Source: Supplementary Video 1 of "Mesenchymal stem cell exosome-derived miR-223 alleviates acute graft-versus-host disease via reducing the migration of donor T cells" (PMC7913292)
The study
The authors examine microRNAs carried by exosomes from mesenchymal stem cells, in particular miR-223, and test in culture and in mice whether miR-223 affects T cell behaviour and acute graft-versus-host disease.

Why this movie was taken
It is the miR-223 condition of a cell crawling assay; a companion movie shows the normal control. Primary mouse (C57BL/6j) lymphatic endothelial cells were grown as a monolayer in a channel slide and transfected with miR-223 mimic for 24 h. Mouse Th1 cells, made in vitro from spleen CD4+ T cells and stained with green CellTracker, were then added. After about 20 min non-adherent cells were rinsed off, and after 10 more min at 37 °C time-lapse imaging was done on an Operetta CLS. Green marks Th1 cells; no label is described for the endothelial layer. The coloured lines with arrowheads are not explained in the paper but appear to be software tracks of cells. Single panel; frame interval and scale are not given. The caption prints "miR-233", probably a typing error for miR-223.

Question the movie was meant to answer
How do Th1 cells move, in speed and distance, on endothelial cells given miR-223 mimic?

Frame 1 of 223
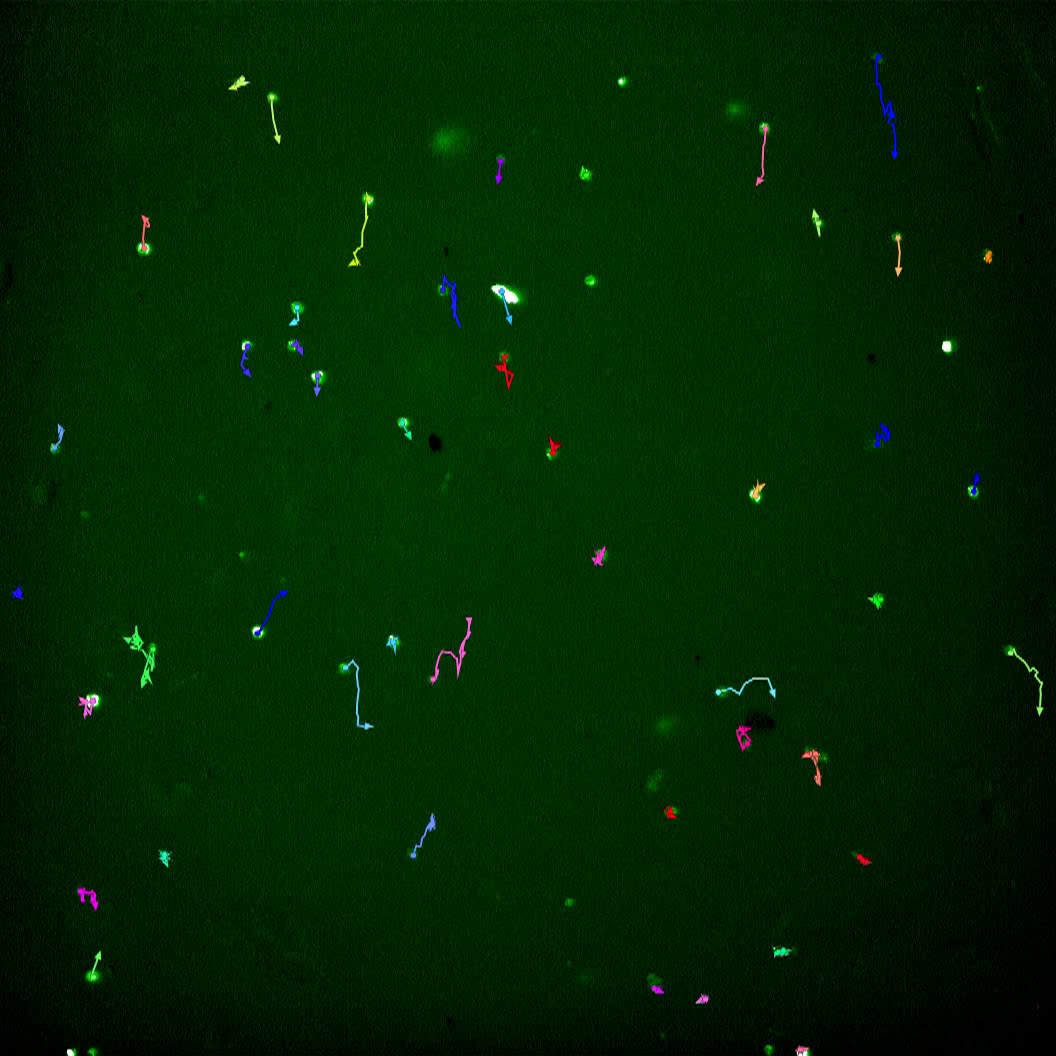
Th1 cells are resting on a monolayer of lymphatic endothelial cells, which T cells can grip with integrins such as LFA-1 binding ICAM-1. In naive mice ICAM-1 is absent from peripheral lymphatic vessels but present on lymph node sinus endothelium (PMC10452152), so how much this cultured layer displays is unknown. From other work, a T cell held this way polarises, pushes actin-rich protrusions forward and contracts its rear, so crawling depends on both its own motor machinery and the ligands beneath it. The miR-223 mimic was given to the endothelium, not the T cells, so the assay asks whether changing the substrate changes T cell speed and distance. A microRNA acts by silencing target messages; ICAM-1 is a reported miR-223 target in arterial endothelium (PMC9379370), making weaker traction a plausible but untested outcome here.

The cells retained after rinsing are sparse and mostly single, so contacts between T cells should matter little. Most look compact and rounded by CellTracker, with no clear leading edge at this magnification; one very bright, elongated object may be a spread cell or a clump. A few blurred signals probably lie out of the focal plane. The unlabelled endothelium cannot be assessed.

The tracks already extend away from many cells, so they probably preview later paths: some form tight tangles suggesting confinement, although a few of these lie where no CellTracker signal can be seen, others longer runs. Several straight runs share a direction, so drift must be excluded before calling them crawling.

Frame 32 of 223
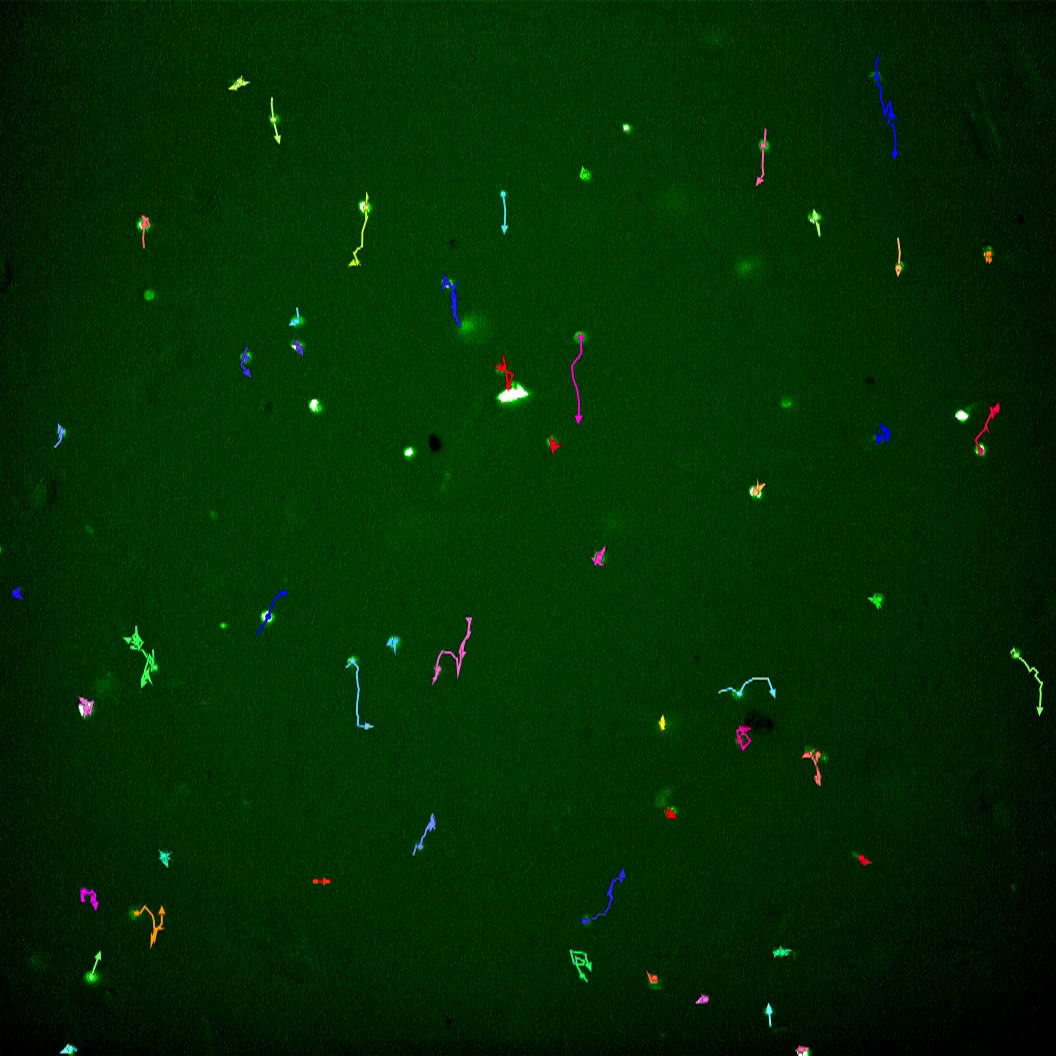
Two kinds of T cell movement now separate: crawling and probable passive transport. In the lower half of the field, single Th1 cells advance short distances in differing directions, some sideways and some opposite to the common direction of the straight tracks, as expected if each cell polarises and pulls on its own adhesions. Others barely leave their tangled tracks, so they are firmly held or turning over contacts locally.

In the upper half, many cells shift the same way, while out-of-focus bodies, probably floating above the endothelium, travel farther in that direction. Dark landmarks on the layer stay put, so this is not stage drift; residual fluid flow is likely, nudging weakly bonded cells. The very bright object rotates as it travels, favouring a loose clump over a spread cell.

Cells progressing along their lines confirm that tracks preview paths. One image is held through frame 23, and new ones appear only at frames 24 and 32. Stillness between those frames is therefore repetition rather than cells pausing, and all movement here rests on two steps. Without the control, no miR-223 effect can be inferred.

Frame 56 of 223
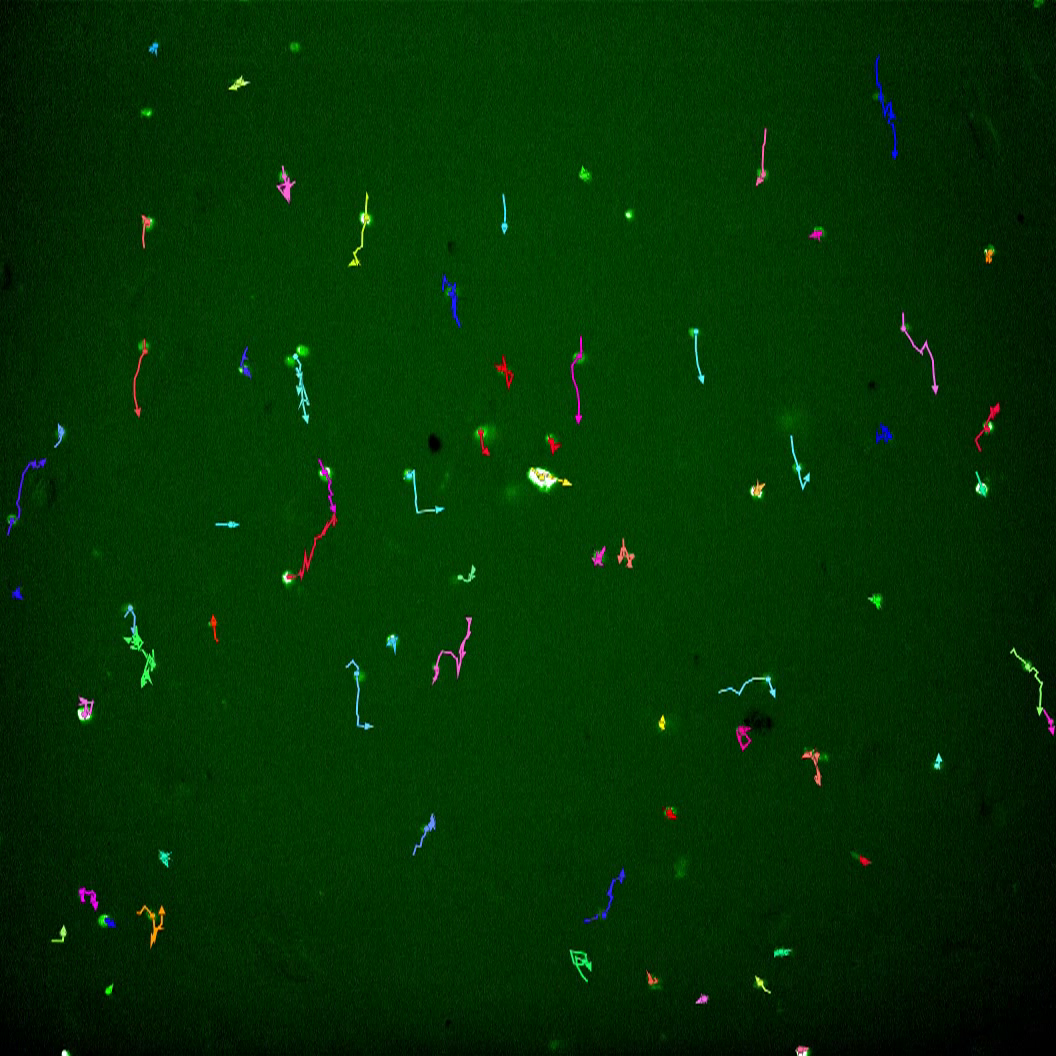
Adhesion strength now seems to sort the Th1 cells, because the same drift carries some along while others resist it. The bright clump gains no ground at frame 41, then jumps about 9% of the field width in the drift direction by frame 48 and slows again, as if its bonds broke and partly re-formed. One bright single cell does the opposite: it is carried, then stops by frame 41 and holds, probably through new integrin bonds.

Crawling is clearest where cells oppose the drift. One bright cell travels against it throughout, and another does so while an adjacent cell is carried past it the other way. A single uniform flow cannot easily explain such neighbours, so these cells are probably generating their own traction, though cells at slightly different heights could meet different currents.

Two other cells draw close together, so my earlier remark that contacts should matter little was too strong. The upstream crawler has also changed to a new track by frame 56, and such splitting would shorten measured distances. Drift would inflate measured speeds, so neither can yet be credited to miR-223.

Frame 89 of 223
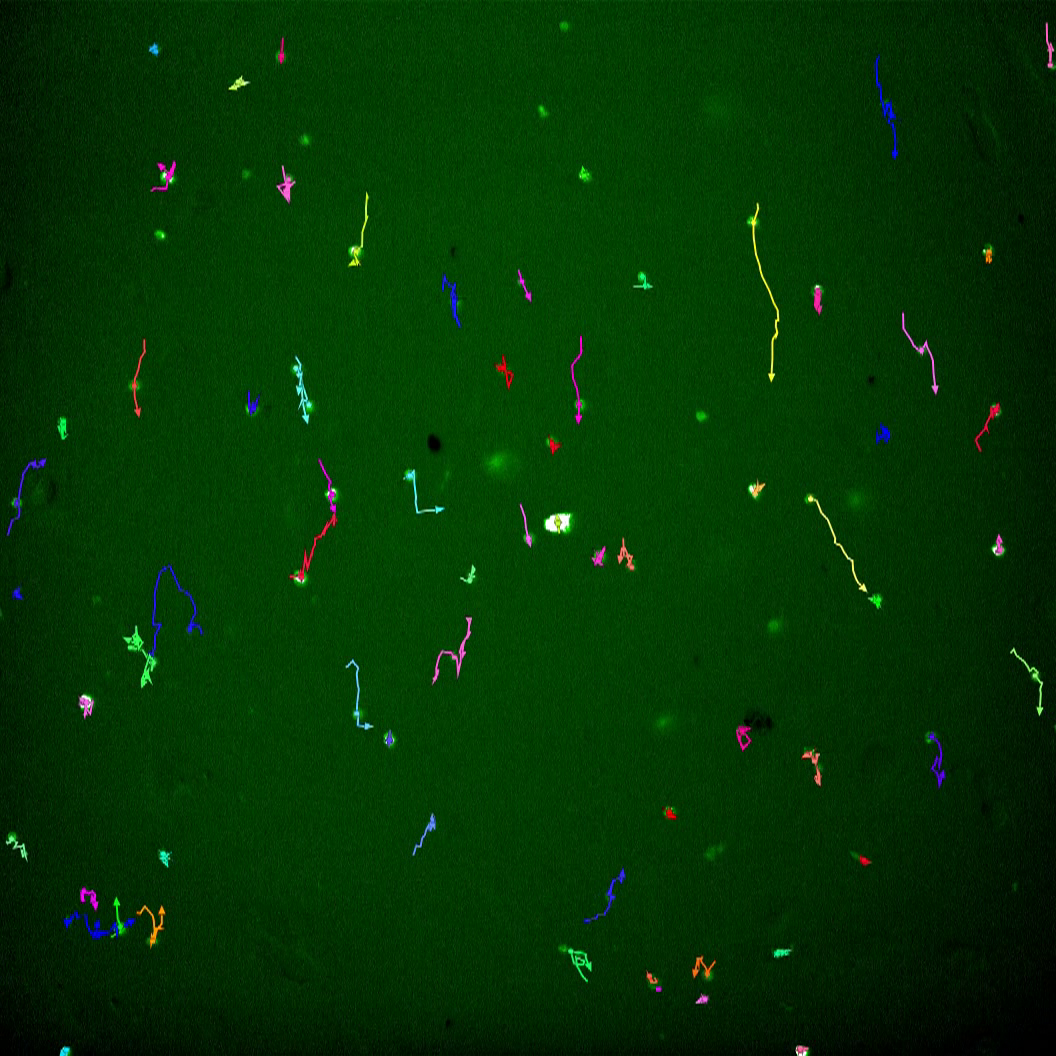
Attachment looks reversible in both directions: Th1 cells let go of the endothelium, ride the drift and take hold again, as expected if their adhesive bonds keep breaking and re-forming. One bright cell near the edge is carried along, then stops at about frame 72 and stays put. Another, previously confined, comes loose, moves fastest until about frame 72 and then slows. The clump repeats its earlier behaviour, shifting little until frame 72 and displaced by frame 80, so it is probably only partly anchored.

Not every counter-drift movement is clearly crawling. One cell advances a little against the drift while a neighbour is swept past it around frames 72–80. In the lower field, however, a blurred body moves against the drift by about 6% of the field width over frames 72–89, faster than the crawlers step, so local currents may run the other way there.

Many cells hold position throughout, so adhesion strength varies between cells on this same miR-223-treated layer. Two touching cells also separate by frame 80, one carried farther, so their contact was temporary. Track handovers continue for cells that never stop, so measured distances remain fragmented.

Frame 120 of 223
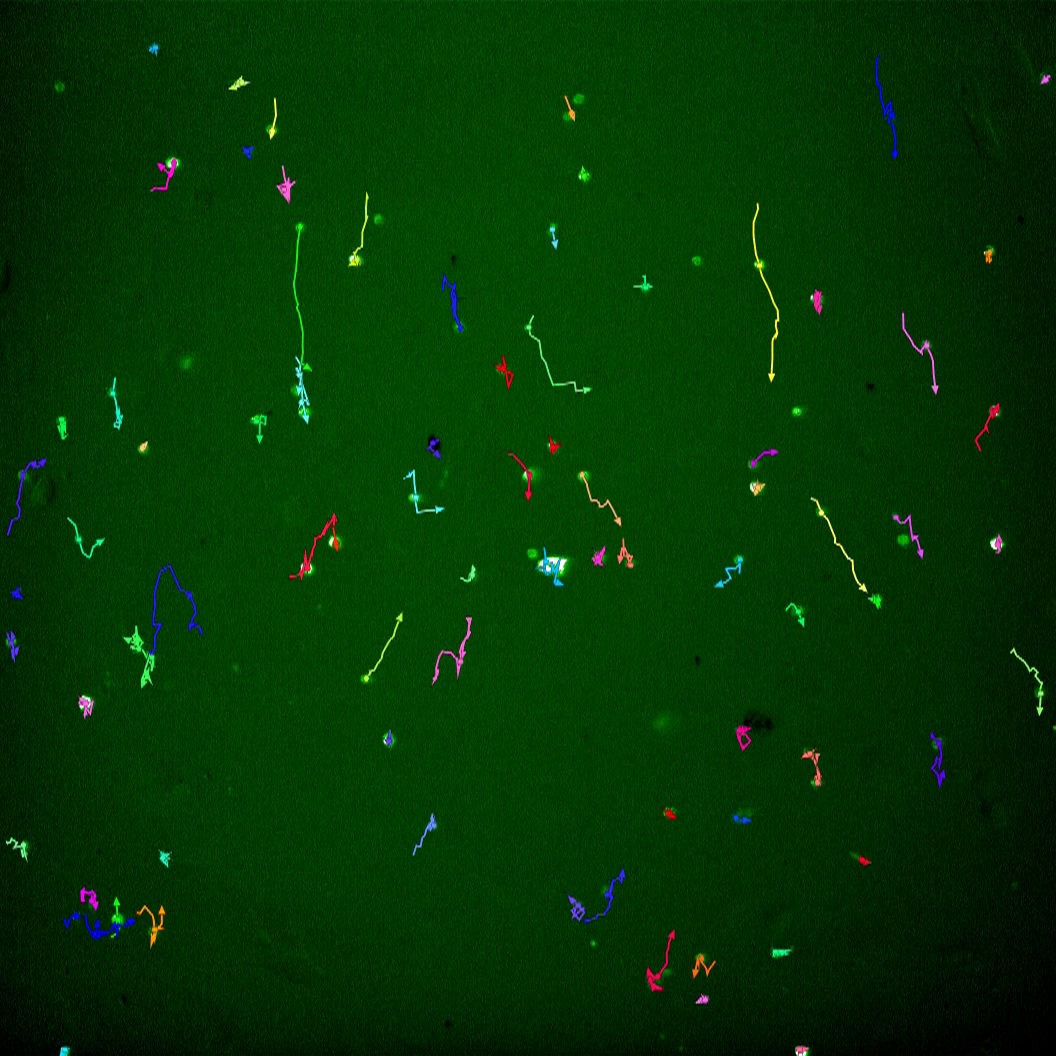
Th1 cells appear to exchange between the drifting fluid and the endothelial surface. One cell in the upper half takes longer steps until frame 113 and blurs as it goes, so it has probably lifted off the layer. A blurred body near the centre becomes more compact by frame 120, as if settling. Grip also changes abruptly in attached cells: one holds until about frame 105 and then slides with the drift, while the clump moves until frame 104 and then stalls.

Crawling does not guarantee progress. The upstream crawler advances until about frame 105, then slips back part of the way while its neighbour is carried toward it, so traction and load are probably closely balanced. Another cell near the edge gains a little ground upstream.

The drift is not uniform. In the lower field a blurred body moves steadily and obliquely against the upper-field direction, by about 5% of the field width over frames 89–120. It may be carried by a local current or be crawling out of focus, so opposing the upper-field drift is not by itself proof of traction.

A track now sits on a dark landmark lacking clear CellTracker signal, so some tracks may not be T cells and could lower measured speeds.

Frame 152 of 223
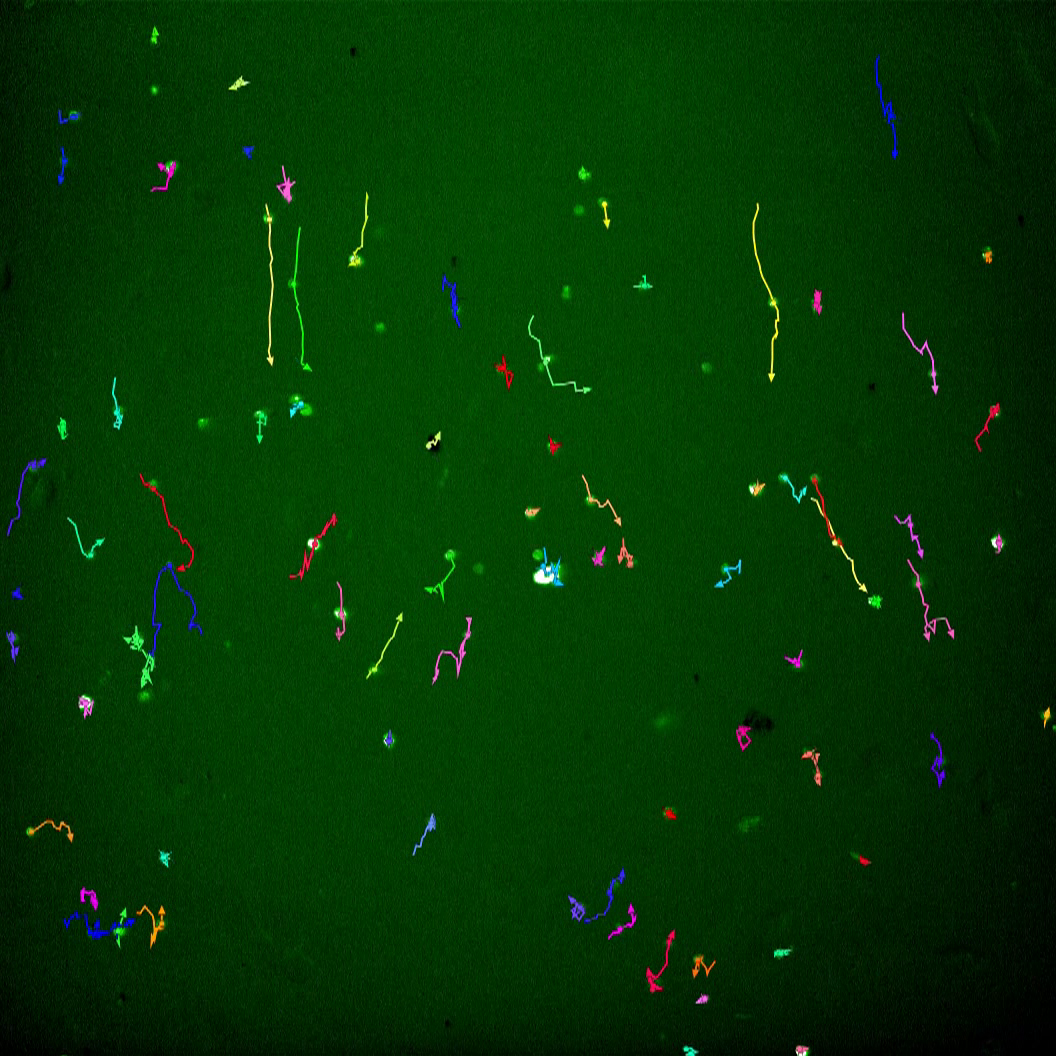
Capture from the fluid is now better supported: the Th1 cell near the centre that seemed to be settling sharpens further, drifts until frame 137, then holds close to the same spot through 152. A fainter body near the side edge also sharpens but keeps drifting, so nearing the endothelium is not enough. Firm arrest probably also needs enough integrin bonds to resist the flow.

Drag and grip separate most clearly in the upper field, where two drifting cells pass either side of a bright cell that stays anchored. Other drifting cells there move on parallel paths, as passive carriage predicts.

The upstream crawler regains the ground it lost by frame 128 and then gains a little more. Its neighbour is swept past it in one large step of about 4% of the field width, then slides on at only about 1% per new image, still moving at 152. That looks like gradual braking by partial adhesion rather than firm arrest. The clump shifts little.

Cells on this one miR-223-treated layer still behave very differently, so average speed would mix adhesion, crawling and drift.

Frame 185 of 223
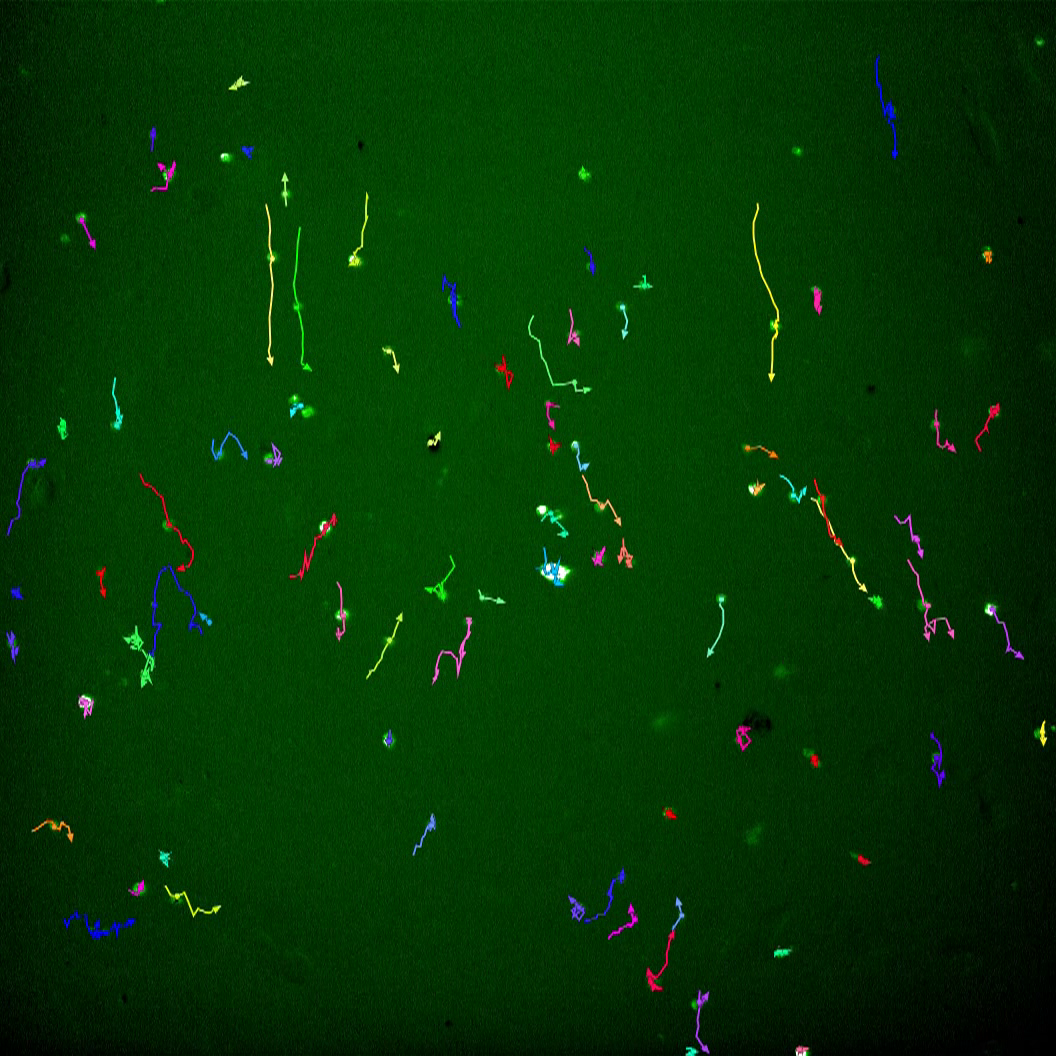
The Th1 cells move by sticking and slipping as well as by crawling. A bright cell near the side edge, anchored for a long time, is dragged downstream by frame 161, holds to 168, slips again by 176 and re-grips. Another cell stays nearly still between frames 168 and 176, then slides by 185. Adhesive bonds probably fail together under drag, then re-form.

Capture also continues. Two blurred bodies above the clump sharpen as they drift; one nearly stops from frame 176, while the other is still being carried. A cell that had stayed beside the clump leaves it by frame 161 and moves about 4% of the field width against the drift, reaching the previously captured cell by frames 168–176. This is probably crawling, because the captured cell and clump beside it do not move that way with it.

The upstream crawler gains more ground, about half of it after frame 176, and a second cell climbs obliquely against the drift. In other work, CD4 T cells crawl upstream on ICAM-1 at a set shear (PMC6527389), so these cells may still find enough ICAM-1 despite the mimic, though neither ligand nor shear was measured here. The slipping cells both change tracks, so distances remain fragmented, and any miR-223 effect still needs the control.

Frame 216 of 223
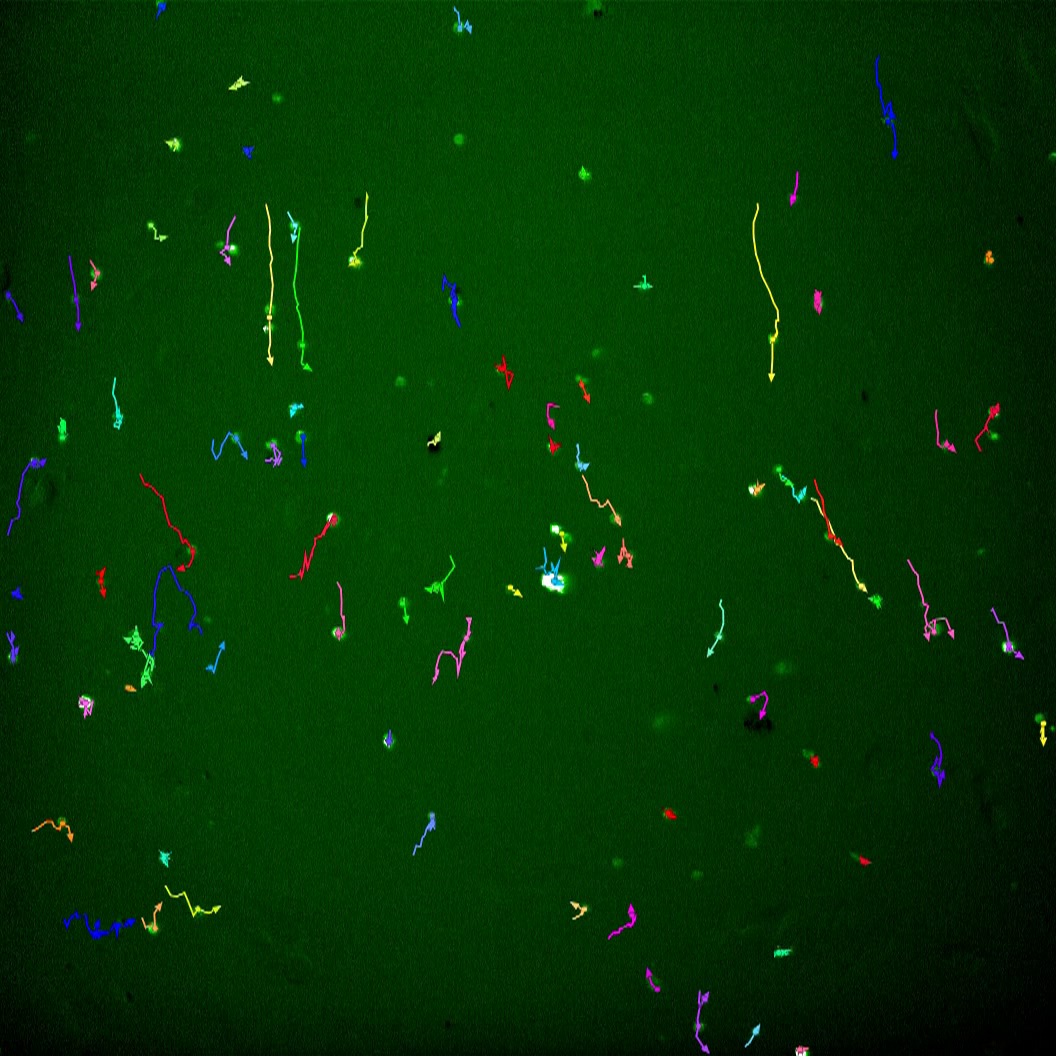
The Th1 cells remain in a shifting balance between grip, traction and drag. Two adjacent cells hold together until frame 209; one then breaks loose and is carried downstream by 216, so grip can fail in one cell while its neighbour stays attached. A bright cell in the upper field slides fastest before frame 200, then slows without arresting.

Traction also fluctuates. The upstream crawler slips back slightly by frame 192, recovers by 209 and then holds. Another cell climbs against the drift until about 209, then bends downstream, which could be a turn or a partial loss of grip.

Several blurred bodies have newly appeared, mostly in the upper field, so cells probably still arrive from the fluid. Blur alone does not show that a body is floating free, however: in the lower field one blurred body stays fixed, and two others only wander back and forth by about 2% of the field width. They may be attached at another depth or sit where the flow is weak.

The released cell receives a new track, so this film cannot isolate miR-223's effect on crawling.

